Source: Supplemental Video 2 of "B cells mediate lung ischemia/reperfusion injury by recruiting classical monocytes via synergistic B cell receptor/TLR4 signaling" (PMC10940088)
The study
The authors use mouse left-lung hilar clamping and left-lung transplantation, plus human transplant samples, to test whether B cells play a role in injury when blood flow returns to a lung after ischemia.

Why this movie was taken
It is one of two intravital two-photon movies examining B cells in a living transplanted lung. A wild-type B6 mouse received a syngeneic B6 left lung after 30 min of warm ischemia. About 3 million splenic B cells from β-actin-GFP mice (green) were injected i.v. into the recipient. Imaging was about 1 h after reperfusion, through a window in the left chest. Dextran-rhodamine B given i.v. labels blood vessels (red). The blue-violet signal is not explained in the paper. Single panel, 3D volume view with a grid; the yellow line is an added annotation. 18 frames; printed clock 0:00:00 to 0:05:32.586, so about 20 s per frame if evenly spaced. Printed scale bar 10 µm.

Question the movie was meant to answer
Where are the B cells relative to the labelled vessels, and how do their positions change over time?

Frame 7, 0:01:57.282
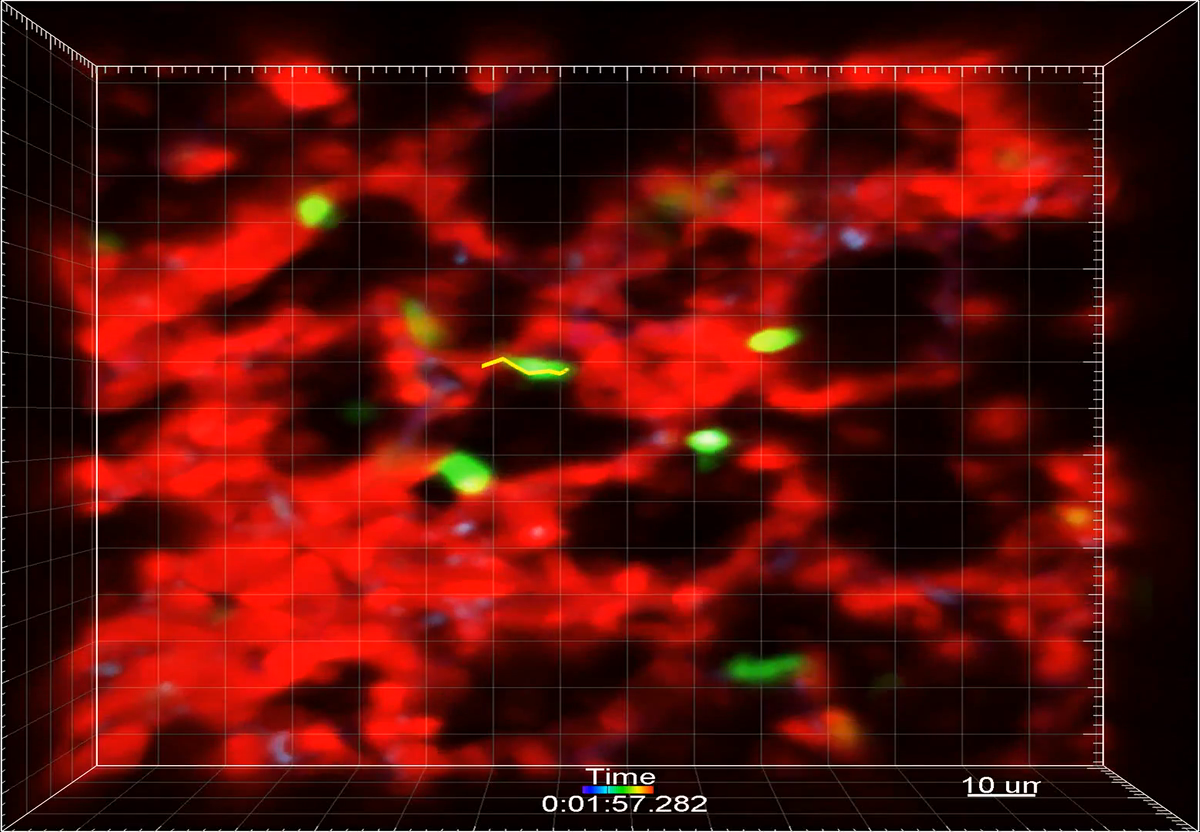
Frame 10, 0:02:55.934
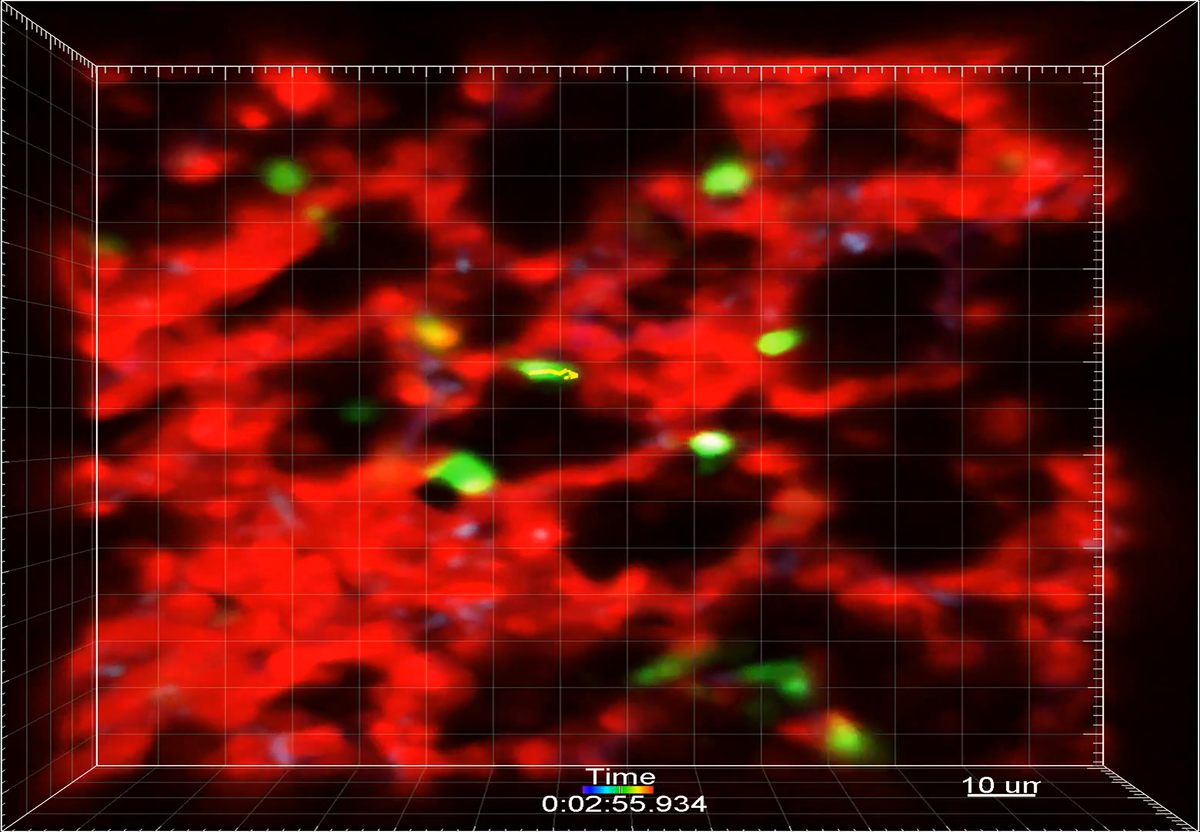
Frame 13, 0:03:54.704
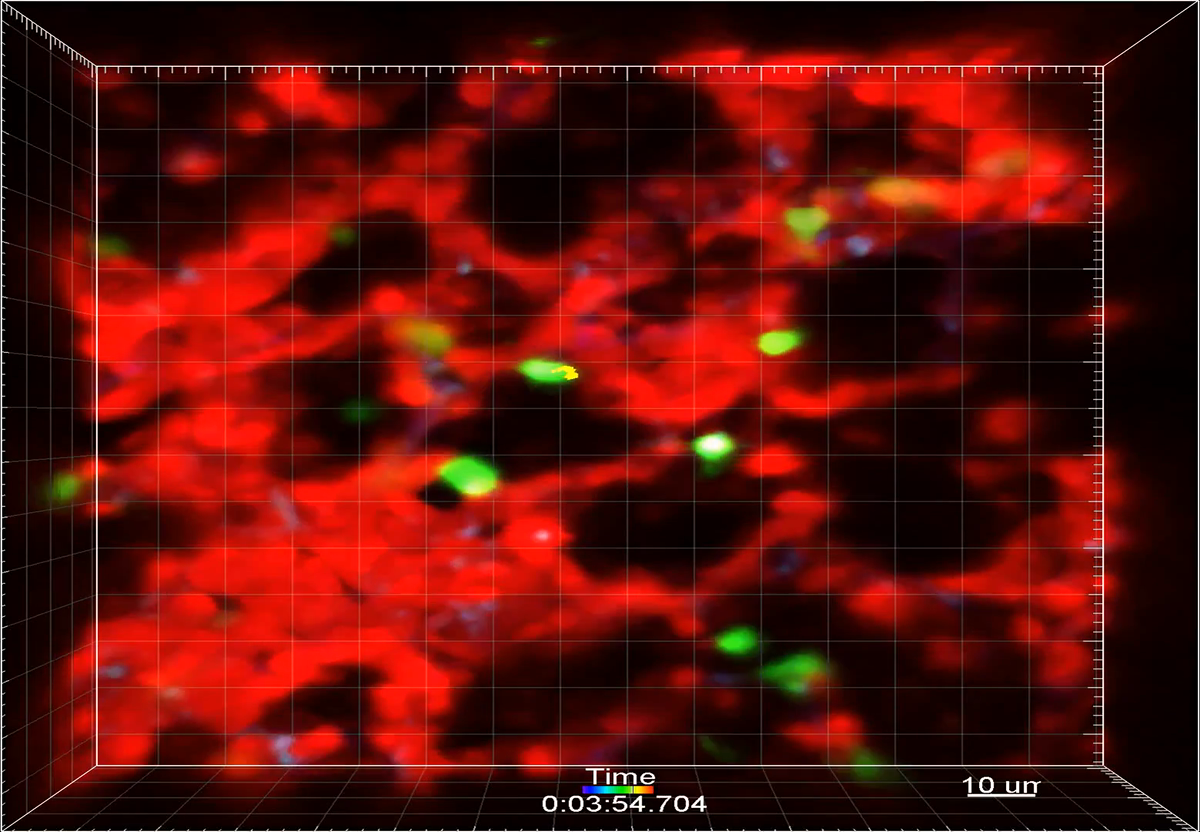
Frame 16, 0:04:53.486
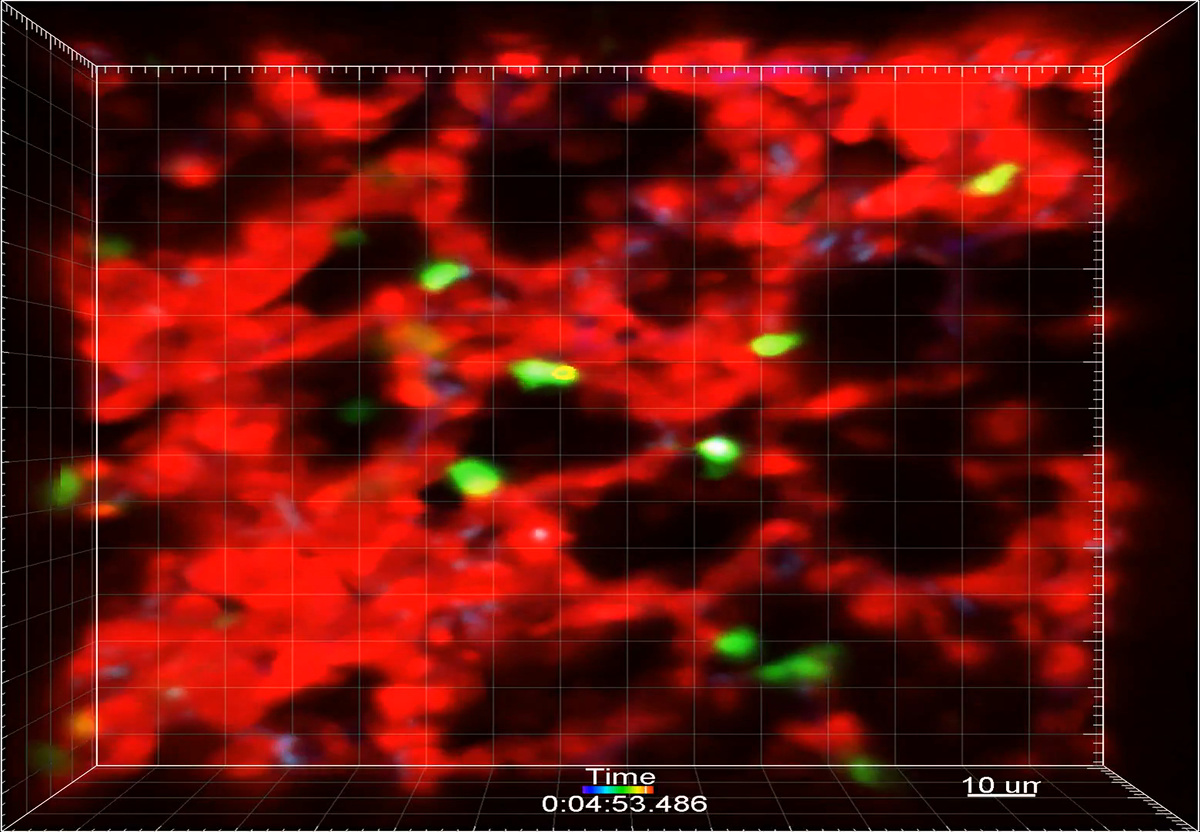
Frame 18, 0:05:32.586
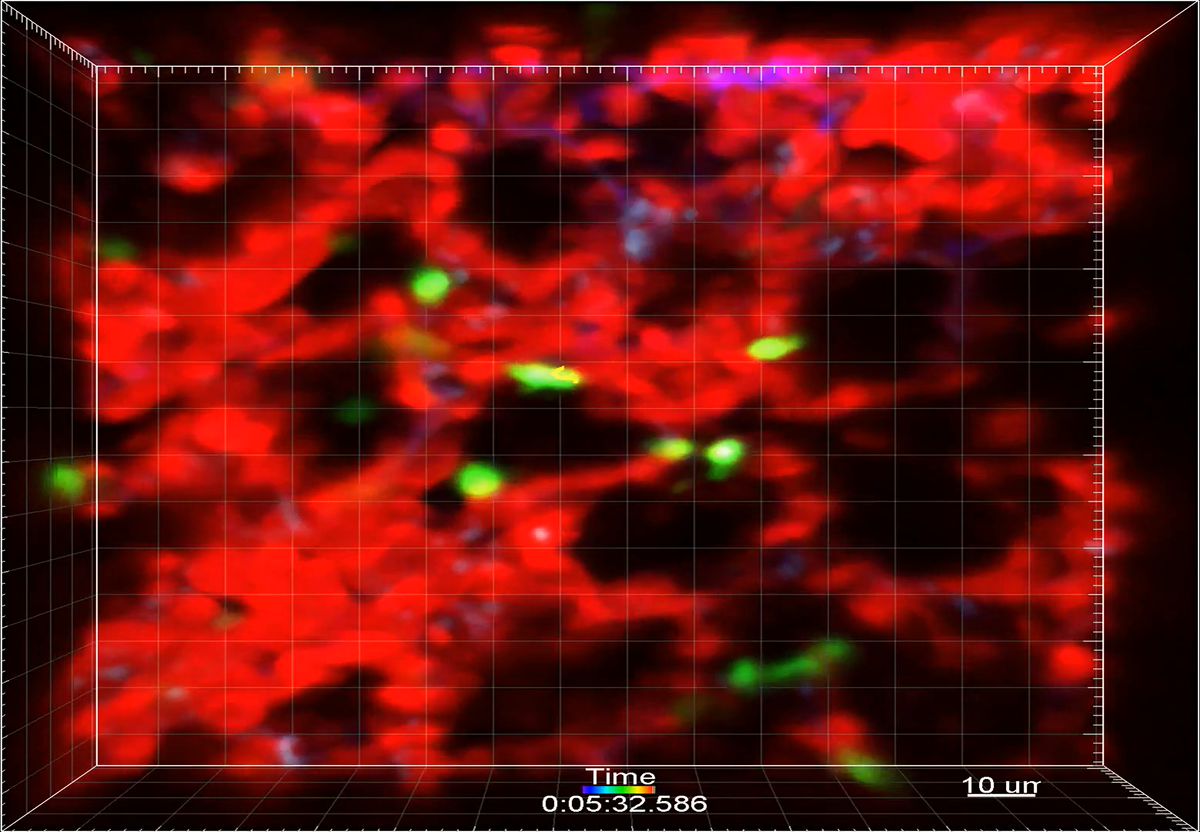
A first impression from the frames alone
A dim GFP body stays at the airspace margin after the bright septal cell goes. The notes say the upper-left B cell disappears. From frame 6 that bright cell, which overlaps dextran, has a darker GFP flank on its airspace side. In frame 10 the signal splits into a shifted body and a faint remnant. From frame 11 only a dim, less dextran-overlapped body remains, about 5 µm by the grid from the original site and at the septum/airspace edge. It stays there until frame 18, more than 2 min. It could be a cell or cell fragment leaving the capillary toward the interstitium, a second deeper cell unmasked when the bright one left, or the same cell sunk in depth. It is a crossing candidate that neither the drawn track nor the notes pick out.

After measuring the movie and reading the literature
Faint green body beside a departing B cell
In one place in one movie, a bright B cell paused about a minute in a lung vessel wall and vanished, and a faint green object stayed at the vessel's edge; it may be a neighbouring cell or a fragment, and no crossing out of the vessel is seen.

This is one event. A GFP B cell appears in the upper-left alveolar septum in frame 5, is bright in frames 6-9 (about a minute), and goes. A small dim green body then stays at the septal margin to the last frame. That is seen: E peak 44-63 against at most 18 in the empty frames 1-4, diameter about 4 µm.

What it means is largely untested. The decisive tests, optical sections and an endothelial label, cannot be run on a rendered projection, and plasma dextran cannot place a cell inside or outside a capillary.

Crossing is not supported. The body lies roughly 1 to 2.5 µm outside the red half-maximum in frames 11-17 without a steady outward trend, and the red edge itself drifts about 4 µm the same way. One late frame (18) is slightly further out.

I favour two neighbouring objects, at about 50%. In frame 10 the dim flank is visible with no bright cell over it, while a bright body 8-9 µm away carries 88% of the frame-9 signal. The yellow remnant at the old place fits a cell moving during a stack of about 20 s (inference from 0.75 s per slice). The movie holds a clear precedent: in frames 1-5 a bright cell passes over a dim neighbour and leaves it behind.

Several measurements weaken that reading. A mirror residual like the frame 6-8 flank is present at all 10 of 10 bright sites, so it does not prove a second object. The frame-10 bright body is dimmer and less red than the frame-9 cell and might be another cell. The body-site signal dips in frame 10. A focus-shift explanation for the frame 10-11 change found no consistent support. A fragment or tether (about 25%), the same cell sunk (8%), an optical or autofluorescent object (9%) and a crossing (8%) therefore remain.

It does not recur: 1 of 8 departures in this movie, with a random-place rate of 2.7%, and 0 of 125 in Video 1 (0.3%), where smaller rendering could hide such a body.

The source reports slow transit and some extravasated B cells, and its caption marks only the yellow-lined cell. Figure 8H shows the other field; Figure 9 and the graphical abstract hold no Video-2 frames. B cells pausing and moving on in lung microvessels, mostly intravascular, were filmed earlier (PMC7455131). Uropod retention is described for extravasating neutrophils (PMC10431918), not shown here. What is left is one real but unidentified faint body, which should not be counted as a crossing candidate without the original z-stack.

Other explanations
1. Fragment, tether or uropod left by the bright cell: about 25%. For: appeared with that cell, small (about 4 µm), about 15-20% of its frame-9 signal. Against: no thread seen; the frame-10 remnant is gone in frame 11 and fits a cell moving during one stack of about 20 s (0.75 s per slice; inference). A 4 µm body can equally be a cut-off cell.
2. B cell crossing to the interstitium: about 8%. For: low red overlap, position just outside the red half-maximum. Against: no steady outward movement over frames 11-17, and most image motion is septal drift. No endothelial label, so in or out of the vessel is untested.
3. Same bright cell sunk or mostly out of focus: about 8%. For: the bright sum was already falling in frames 6-9; the frame-10 bright body may be a different cell. Against: in frame 10 flank, remnant and bright body coexist.
4. Optical, rendering or autofluorescent object: about 9%. For: flank-like residuals at 10 of 10 sites. Against: the body persists without the bright cell; perspective blur should point to the image centre, but tails do so in only 34% of 106 measurements (mean cosine -0.29). Autofluorescence is untested.

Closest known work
Nearest: PMC7455131 (opened, passages): intravital lung imaging of CD19-tdTomato mice; B cells predominantly intravascular, some flowing, some slow, some pausing on endothelium. Same: pause and departure of a B cell in lung microvessels. Differs: no transplant or ischemia. Left as new: only one unidentified dim body beside one paused cell, without a shown mechanism.
PMC10940088 (source, opened): same movie; slow transit and extravasation claimed; this site not described.
PMC10431918 (opened, passages): delayed uropod detachment and elongation in extravasating neutrophils. Resembles rival 1, but other cell type, and the retained part belongs to a cell already crossing.
PMC13419584 (preprint, opened, passages): anuclear neutrophil cytoplasts in inflamed lung capillaries; different cell type, no nuclear label here.
PMC13694715 (abstract opening only): GPR84 and uropod detachment.

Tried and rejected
- Flank as proof of a second object: rejected as proof; 10 of 10 bright sites give a mirror residual.
- Focus shift as cause of the frame 10-11 change: a local septal jump of about 7.5 px and brightening of the (355,412) body (15k to 43k, frames 9-11) coincide, but the (110,238) body and two bright cells show no matching jump and frame 11-18 correlations have mixed sign. Unproven.
- Perspective blur making the flank: tails do not point to the centre (34% of 106).
- Deeper cell visible before frame 6: not seen in frames 1-4.
- Departure detectors in checks discarded: the first did not test for newness, the second missed the target. A check recovers it but was tuned after seeing it.
- Summed GFP as strict conservation: limited by saturation.
- Frame-10 residual in a check mixes remnant and flank; positions read from checks.

